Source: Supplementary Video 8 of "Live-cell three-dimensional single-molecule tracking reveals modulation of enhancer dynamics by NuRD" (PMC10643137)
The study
The authors track single molecules of the NuRD chromatin-remodelling complex in 3D in live mouse embryonic stem cells, to ask how it binds chromatin and whether it affects enhancer movement.

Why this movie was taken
It is one of three single-cell examples of raw 500 ms exposure data. CHD4, the NuRD remodeler, carries a HaloTag sparsely labelled with the dye JF549 (grey); the cells appear to be the wild-type line with MBD3 present, though the caption does not say so. Long exposures blur freely diffusing molecules, favouring detection of chromatin-bound ones. A double-helix microscope images each molecule as two spots: their midpoint gives the x,y position and their angle the depth, within a slice about 4 µm thick. Localisations and tracks are overlaid; coloured lines are tracks, different colours being different molecules, and the yellow circle presumably marks the current localisation. Single panel, one cell; 100 frames, 0.5 s apart, clock 0 to 49.5 s. Scale bar 2 µm.

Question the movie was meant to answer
Where do single CHD4 molecules appear, how long can each be followed, and how does each move, if at all?

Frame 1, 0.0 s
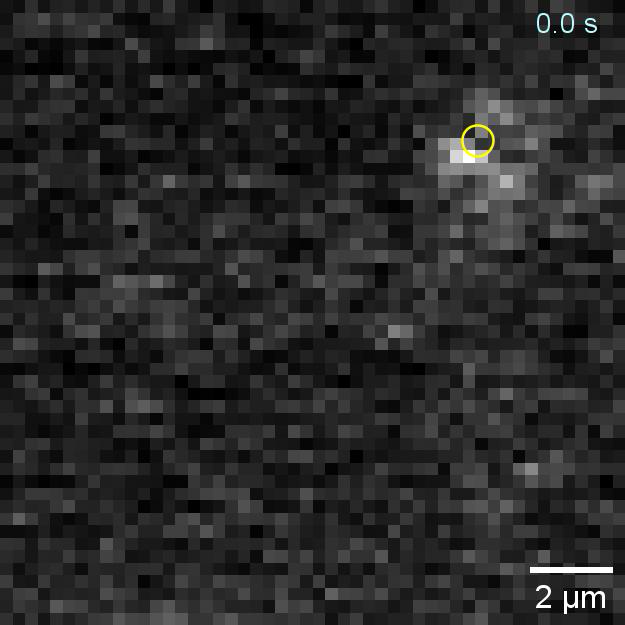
CHD4 is the ATP-driven nucleosome remodeler of NuRD. Known biochemistry has MBD3 and GATAD2 joining it to a deacetylase module containing HDAC1/2, MTA proteins and RBBP4/7. In embryonic stem cells, NuRD acts at enhancers and promoters, where it tunes nucleosome positions, acetylation and transcription factor access, and so helps cells respond to differentiation cues. A CHD4 molecule alternates between diffusing through the nucleoplasm and engaging chromatin. Once engaged, it should move only as much as the chromatin beneath it, so its track can report both how long it binds and how mobile that locus is. Dye bleaching or leaving the focal slice can also end a track.

At the start, one CHD4 molecule is localised, and it has probably stayed nearly still for most of the half-second exposure. In earlier tracking in these cells, mobile CHD4 diffused at about 0.65 µm²/s (PMC4942838), enough to smear its light over a micron or more in one exposure. The circle lies between a bright lobe and a much fainter one, as expected for a double-helix image, though the unequal lobes leave the pairing uncertain. The haze around it probably comes from moving or out-of-focus CHD4. Most CHD4 is unlabelled, so the dark remainder does not mean CHD4 is absent, and the nuclear edge cannot be traced. With no track yet, binding time and motion are still unknown.

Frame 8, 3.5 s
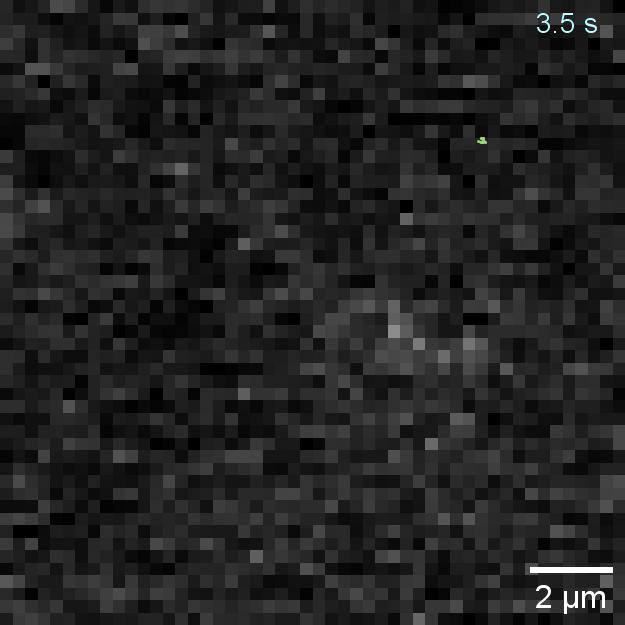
This CHD4 molecule has stayed at one place for at least about 3 s, most simply explained by NuRD holding onto chromatin. Its track, last localised at 3.0 s, is a knot only about 0.2 µm across with no net direction, whereas free CHD4 would probably wander microns in that time. Some of that spread is localisation error, so the locus itself may move even less. The two lobes keep roughly the same angle, so its depth changed little, and they dim together at 3.0 s, which settles the earlier doubt about their pairing.

By 3.5 s the molecule is gone. The weak last image fits light lost partway through that exposure, by bleaching or by release into fast diffusion; a slow drift out of the slice is less likely. Because binding began before the movie, 3 s is only a minimum. The surrounding haze had largely faded by 2 s, while a faint spot nearer the middle of the field stays lit in almost the same place without being localised, so whether it is bound CHD4 or fixed background remains open.

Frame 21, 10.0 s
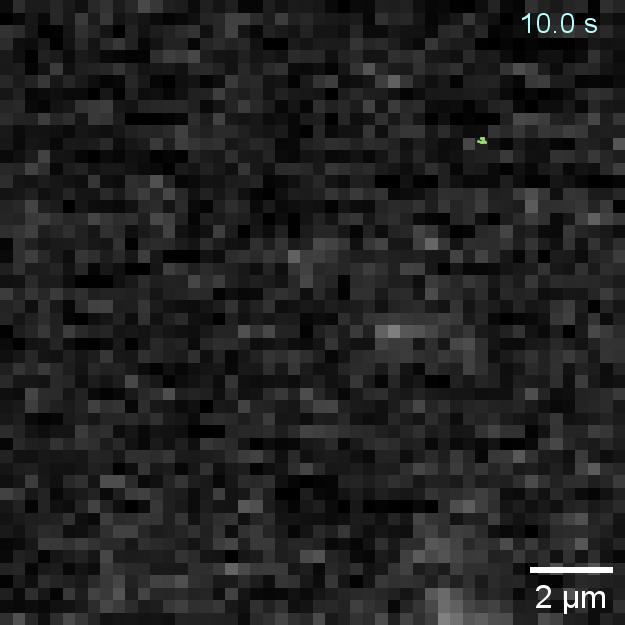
No labelled CHD4 molecule settles for long enough to be localised between 3.5 and 10 s, but some CHD4 is probably passing through. Light flares at 4.0 s in two patches about 2 µm apart, several microns from the first site, and its brightest part lies somewhere new in each exposure until 6.0 s, shifting by roughly 1 to 3 µm. Free CHD4 would do this, whereas a chromatin-bound molecule would hold its place.

The first molecule's track gains no points and no light returns at its site. That makes a brief dye blink less likely, but leaves bleaching and release from chromatin equally open. With so few copies labelled, the gap says nothing about how often NuRD binds: unlabelled CHD4 could occupy that site or others unseen.

The faint central spot stays above its surroundings in every exposure, without clear on-off steps, travel or a consistent second lobe. Steady local background therefore fits better than repeated CHD4 binding, although a bound molecule near the edge of the slice cannot be excluded. By 7 s a broader haze has appeared near the lower edge of the field and it is still there at 10 s, probably out-of-focus or moving CHD4.

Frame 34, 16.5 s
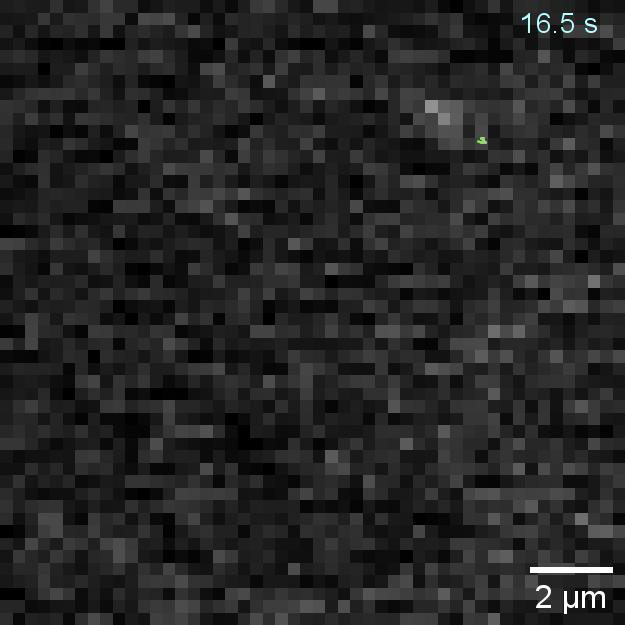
No CHD4 molecule has yet given a second track, but one may be settling onto chromatin near the first binding site. A compact signal appears at 15.5 s and is sharper at 16.5 s, within a few tenths of a micron of the same place in every exposure. Free CHD4 would be unlikely to hold that position, so binding is plausible. Without a circle or clear second lobe, depth and identity remain uncertain. The spot lies about 1.2 µm from the first track, but a lone lobe sits about 0.75 µm from its molecule's true position, so the two sites could be only about half a micron apart. It may be a different molecule, or the first one rebinding.

Lower in the field, the haze becomes two diffuse patches that brighten between 10.5 and 12.5 s and are gone by 13.0 s. At 12.0 and 12.5 s they lie about 1.6 µm apart with nearly the same midpoint, so one CHD4 molecule may have slowed for about a second, but they are too broad to establish binding. The central spot is still faintly lit at 16.5 s, again without moving, which favours fixed background.

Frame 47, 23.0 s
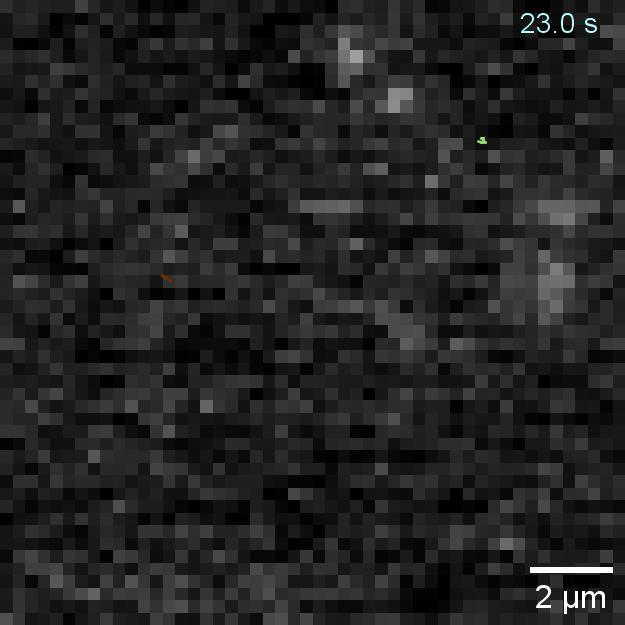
A second CHD4 molecule is held nearly still, probably on chromatin, but more briefly than the first. Two lobes keep their place and a similar angle from 20.5 to 21.5 s, and it is circled from 21.0 s. The last circle, at 22.0 s, has no light beneath it, so the hold probably ends after about 1.5 s, by release, bleaching or loss of focus. A bright lobe was already at the same place at 19.0 s and lost by 20.0 s, so the dye may have blinked or CHD4 may have visited twice. Its track spans about 0.25 µm, too few points to separate chromatin motion from error. Lying about 8 µm from the first track, it is probably a different molecule.

The candidate near the first site keeps one compact lobe in place through 18.0 s, briefly smeared at 17.5 s, and is gone by 18.5 s. A hold of about 3 s is likely, though no partner lobe shows its depth. Bright patches elsewhere at 18.5 and 19.0 s largely fade by 20.0 s, probably mobile CHD4.

From 22.0 to 23.0 s, two patches at the right stay about 1.5 µm apart at a similar angle, with their midpoint held within about 0.3 µm, so they are probably another paused CHD4. A clear new pair near the top at 23.0 s, faint at 22.5 s, has a different angle and so lies at another depth.

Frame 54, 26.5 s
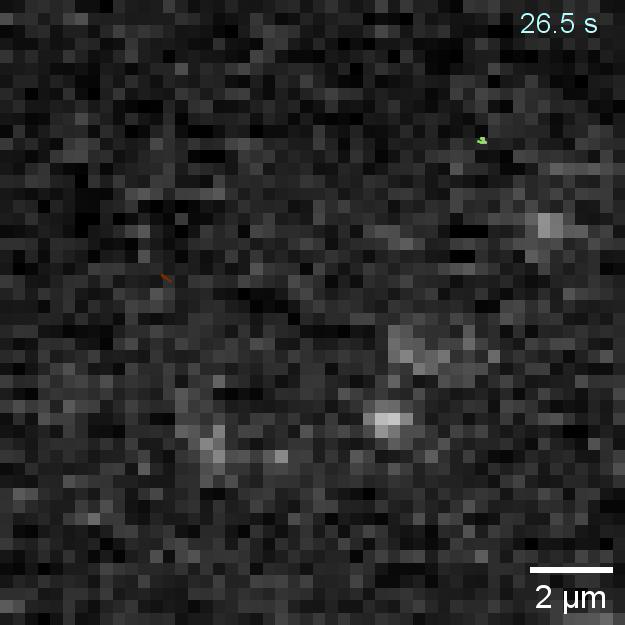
Several CHD4 molecules now seem to pause on chromatin, although none gains a track. The pair of lobes near the top is present in every exposure to 25.5 s, with its midpoint held within about 0.1 µm and a similar angle, and only a trace remains at 26.0 s. That is best explained by one molecule bound for about 3 s since 22.5 s, with little change in depth. Release, bleaching or loss of focus could have ended it.

The pair at the right is lost by 23.5 s, so that pause probably lasted only 1 to 1.5 s. About 1 µm from there, a compact signal holds within about 0.4 µm from 25.0 to 26.5 s, with a fainter partner about 1.5 µm away at a steady angle, so it may be another bound molecule, or the same one after a short move. A brighter one appears at 26.0 s lower in the field and stays put at 26.5 s, but its partner lobe is diffuse. A spot at the left at 26.0 s lasts only one exposure, so it probably reflects a moving molecule or a brief pause.

The tracks therefore probably miss some bound CHD4.

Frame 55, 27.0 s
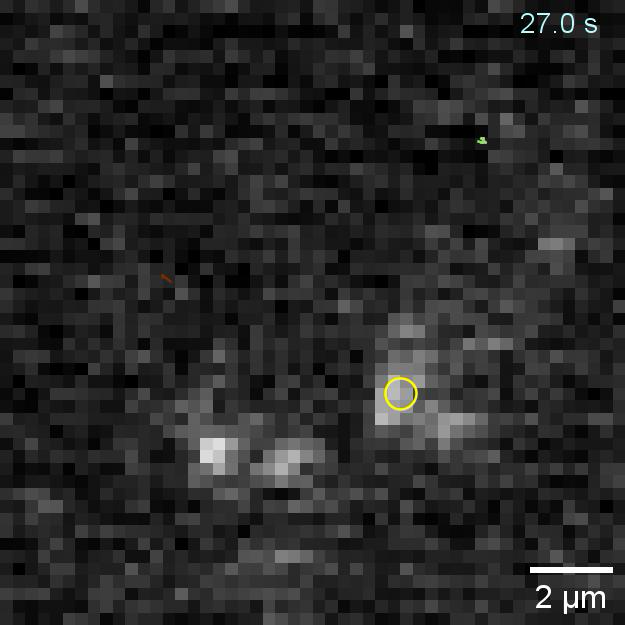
A CHD4 molecule low in the field is probably starting to dwell on chromatin. Two faint lobes at 26.5 s sharpen into a clear pair at 27.0 s, about 1.8 µm apart, in nearly the same places and at a similar angle. The brightening would fit binding partway through the earlier exposure, but the pair is not circled and two exposures cannot establish how long it stays.

The newly circled position, to its right, is less secure evidence of binding. It lies within about 0.2 µm of the midpoint between the compact spot seen at 26.5 s and its diffuse possible partner, so it may be the same CHD4 molecule. Yet its light is now spread over roughly 2 µm and fills the circle rather than leaving a gap between lobes. The molecule may be moving or coming off, or a second may overlap it.

The compact signal farther right has dimmed, so that possible binding may be ending, by release, bleaching or loss of focus.

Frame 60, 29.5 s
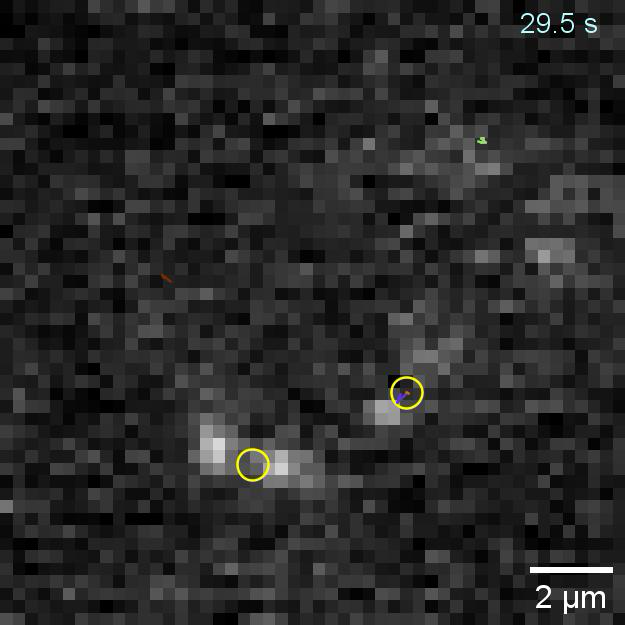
Two CHD4 molecules are now dwelling at separate sites, probably both on chromatin. The low pair of lobes keeps nearly the same place and angle in every exposure from 27.0 to 29.5 s, so that molecule has probably been bound for about 3 s with little change in depth. It is circled only at 29.5 s, so its record will greatly understate its dwell.

The neighbour to its right stays within about 0.3 µm. Its first track stops at 28.0 s and a differently coloured one begins at essentially the same point at 29.0 s, yet faint light remains at 28.5 s. One bound CHD4, missed once, explains this better than rapid replacement. The extra light below it fades after 27.0 s, so the earlier spread probably came from a second, mobile molecule rather than this one coming off.

Farther right, the compact signal brightens at 27.5 s, is lost by 28.5 s and returns at 29.5 s, so its dimming was not a clear ending; blinking, depth change or rebinding could explain this.

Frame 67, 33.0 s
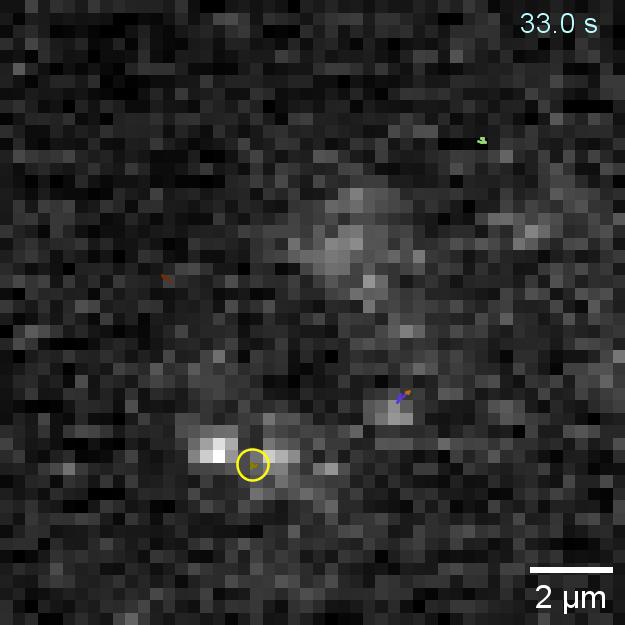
Two CHD4 molecules probably keep their hold on chromatin throughout this interval, making these the longest dwells so far. The low pair of lobes persists, so that molecule has probably been bound for at least 6 s since 27.0 s. It loses its circle at 32.0 and 32.5 s although both lobes remain visible, then is circled again at 33.0 s, so those gaps are missed detections rather than release. Its track stays within about 0.2 µm with no net travel, like the first molecule, so the locus beneath it is confined on this timescale.

The neighbour's track stops at 30.0 s, yet its lower lobe remains to 33.0 s and a likely upper partner is visible at 32.0 and 32.5 s. It has probably outlasted its record, though the fainter upper lobe leaves its depth uncertain.

The compact signal farther right smears and shifts by about 1 µm between 30.0 and 31.0 s, which weakens the case for steady binding. A broad patch near the centre at 33.0 s is probably mobile or out-of-focus CHD4.

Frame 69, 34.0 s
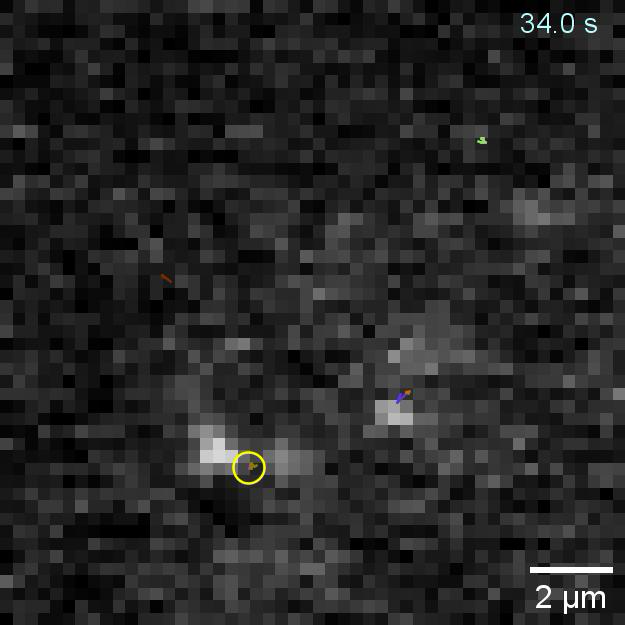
The low CHD4 molecule is still held, probably on chromatin. Its paired lobes persist through 34.0 s, extending the likely dwell since 27.0 s to about 7 s. Its localised position shifts only about 0.1 µm, no more than the earlier scatter, so this need not be movement of the locus. The left lobe broadens slightly at 34.0 s, but one exposure cannot show a change in binding.

The neighbour's lower lobe also remains in place and is compact at 34.0 s, again without a circle, so that molecule probably stays bound beyond its record. The light above it is now too broad to be a trustworthy partner.

That extra light may come from mobile CHD4. The broad central patch thins at 33.5 s and is mostly gone by 34.0 s, as diffuse light appears about 3 µm away beside the neighbour. One molecule diffusing that far in a second is plausible, though the link is a guess.

The compact signal farther right brightens, then blurs, shifting about 0.6 µm overall, so steady binding there remains unproven.

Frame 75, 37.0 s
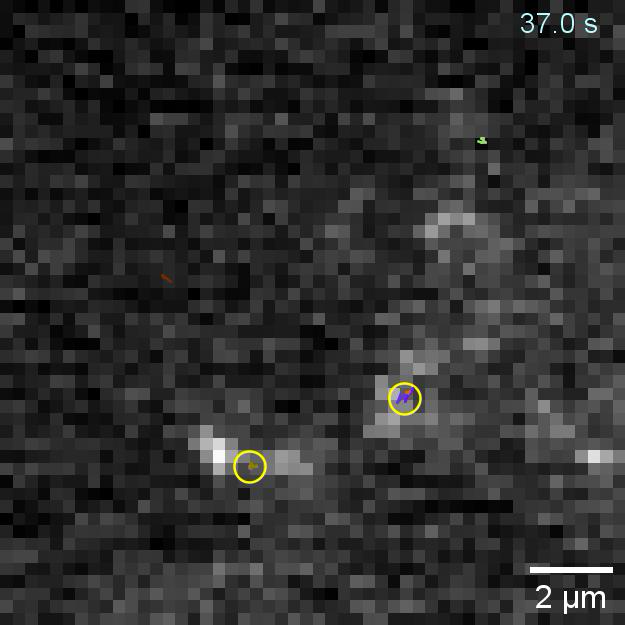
Two CHD4 molecules stay in place, probably on chromatin, and their likely dwells now reach about 10.5 s for the low one and 11 s for the neighbour, whose lobes first appeared at 26.0 s. Both are far beyond the first molecule's 3 s minimum. The low molecule's lobes remain in every exposure, though it goes uncircled from 34.5 to 35.5 s. When circled again, it lies within about 0.1 µm of its earlier position, so its locus still shows no net movement.

The neighbour is localised again at 35.0 s and through 37.0 s, over its old tracks. That supports one bound molecule missed by the tracking, although replacement cannot be excluded. Its positions span about 0.4 µm, but its light is broad at 36.5 and 37.0 s, so some of this may be overlap with mobile CHD4 or localisation error.

The compact signal farther right fades by 36.0 s; release, bleaching or loss of focus could explain that. At the right edge, a sharp spot appears at 37.0 s with a fainter patch about 1.2 µm away. These may be the two lobes of another CHD4 starting to bind, but one clear exposure cannot establish it.

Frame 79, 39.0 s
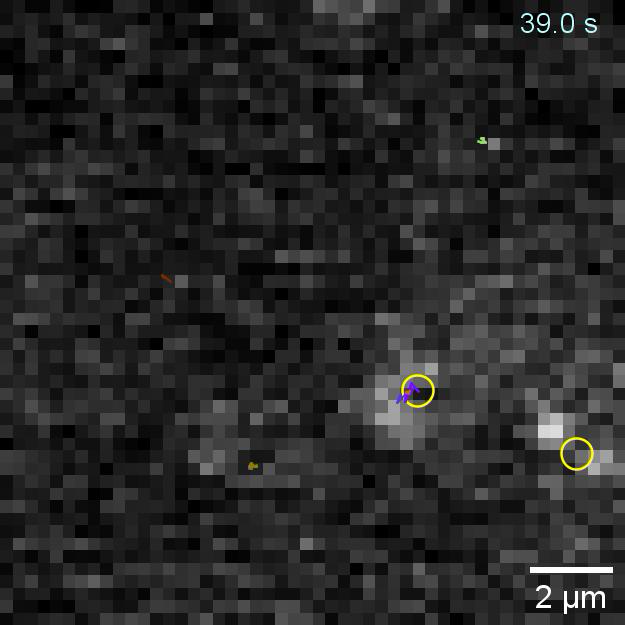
One long CHD4 dwell has apparently ended while another is probably under way. The low molecule keeps both lobes through 38.5 s despite losing its circle after 37.0 s, so it probably held chromatin for about 12 s since 26.5 s, with its midpoint never straying more than about 0.2 µm. By 39.0 s only a faint trace remains near its left lobe. That abrupt loss fits bleaching or release early in the exposure; slow drift in depth fits less well.

At the right edge, the two lobes first seen at 37.0 s recur in every exposure with the same midpoint, about 1.4 µm apart at a steady angle, although one or other nearly fades at 38.0 s. The molecule is first circled at 39.0 s. This CHD4 has probably been bound for about 2 s with little change in depth.

The neighbour persists, taking its likely dwell to about 13 s. Its position jumps about 0.3 µm at 38.5 s and again at 39.0 s, but with uneven, broad lobes this may be localisation error rather than chromatin motion.

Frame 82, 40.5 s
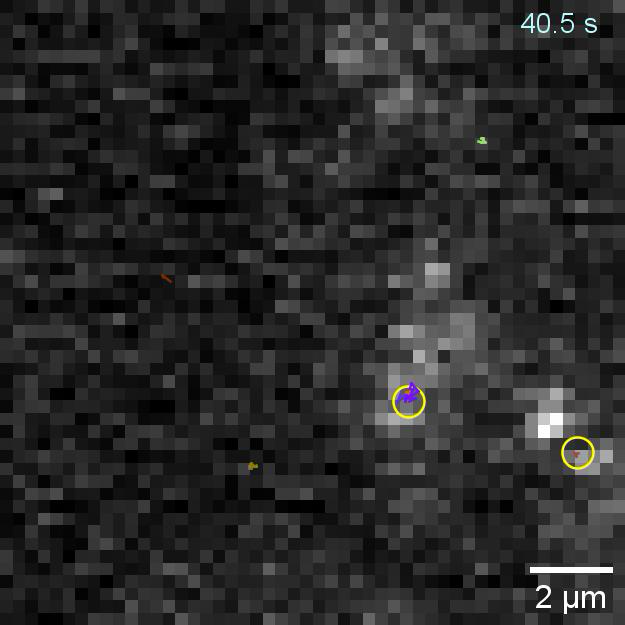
Two CHD4 molecules remain held, probably on chromatin, and the right-edge one gives the clearer evidence. Both its lobes recur at nearly the same spacing and angle, and its four localisations lie within about 0.1 µm. With no net travel or obvious depth change, its likely dwell since 37.0 s reaches about 3.5 s. The neighbour is circled in every exposure, extending its likely dwell to about 14.5 s. Its positions scatter more, by about 0.3 µm, but back and forth, and diffuse light above it contaminates the upper lobe, so this need not mean a more mobile locus.

Near the top, CHD4 light returns to a site it occupied earlier. Two uncircled spots about 1.4 µm apart appear at 40.0 s and blur in place at 40.5 s, within about 0.1 µm of the midpoint of the pair held there until 25.5 s and at nearly the same angle, so at a similar depth. Nothing was seen there for some 14 s between. The same CHD4 may have gone dark and recovered, or it or another molecule may have bound the same locus again; the pixels cannot tell which.

The low molecule's residual light is gone by 39.5 s and does not return, supporting a real end to its signal, by bleaching or release.

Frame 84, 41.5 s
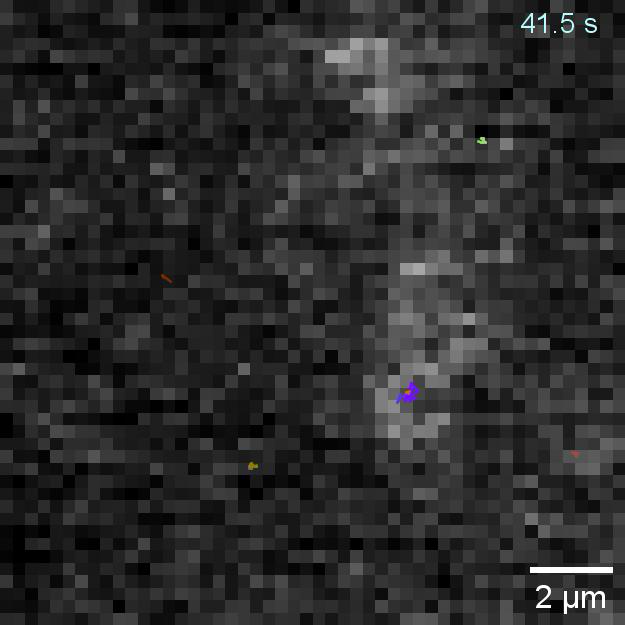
The right-edge CHD4 molecule loses most of its light about 4 s after it first appeared at 37.0 s, so its dwell may be ending. Both its lobes fall together at 41.0 s while keeping their place and angle, and by 41.5 s only a weak, diffuse patch remains. Its final localisation shifts less than 0.2 µm despite the poor light, so nothing suggests that it wandered. Bleaching or release early in the 41.0 s exposure fits this better than slow drift in depth, but a dim or blinking dye could look the same.

The neighbour probably remains on chromatin until at least 41.0 s, a likely dwell of about 15 s. It is uncircled then, yet two compact lobes about 1.6 µm apart straddle its track. At 41.5 s both lobes broaden, which could reflect movement, release during the exposure or overlap with mobile CHD4.

Near the top, the two uncircled lobes have recurred since 40.0 s at a similar angle, with their midpoint shifting about 0.3 µm. This strengthens the case for a CHD4 molecule pausing there, though their breadth still leaves binding uncertain.

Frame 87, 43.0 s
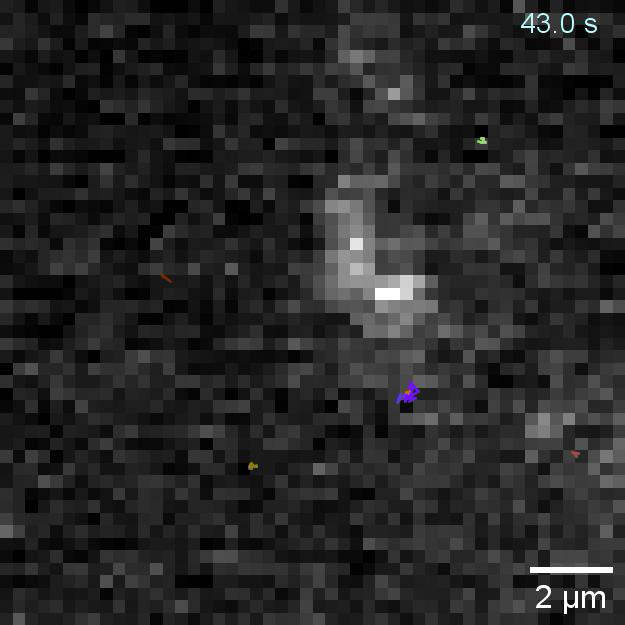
The neighbour's long CHD4 dwell has probably ended after about 15 s. Its lower lobe is lost by 42.0 s, only faint light remains beside its track, and no circle returns. The broadening at 41.5 s would suit release during that exposure, but bleaching is equally possible.

A bright CHD4 signal appears at 43.0 s about 3 µm from that track. Its two unequal lobes, about 1.3 µm apart, suggest a molecule slowing or binding, but the upper one is smeared over more than 1 µm, so it may still be moving. It could be the neighbour after release, though a new molecule is at least as likely, as diffuse light was already nearby.

Near the top, the uncircled pair keeps its place and angle while dimming by 43.0 s. A roughly 3 s chromatin dwell there is now more convincing.

At the right edge, two faint lobes again straddle the earlier track at 43.0 s, centred within about 0.1 µm of it. The dye may have dimmed or blinked while CHD4 stayed bound, or CHD4 may have rebound there; one exposure cannot decide.

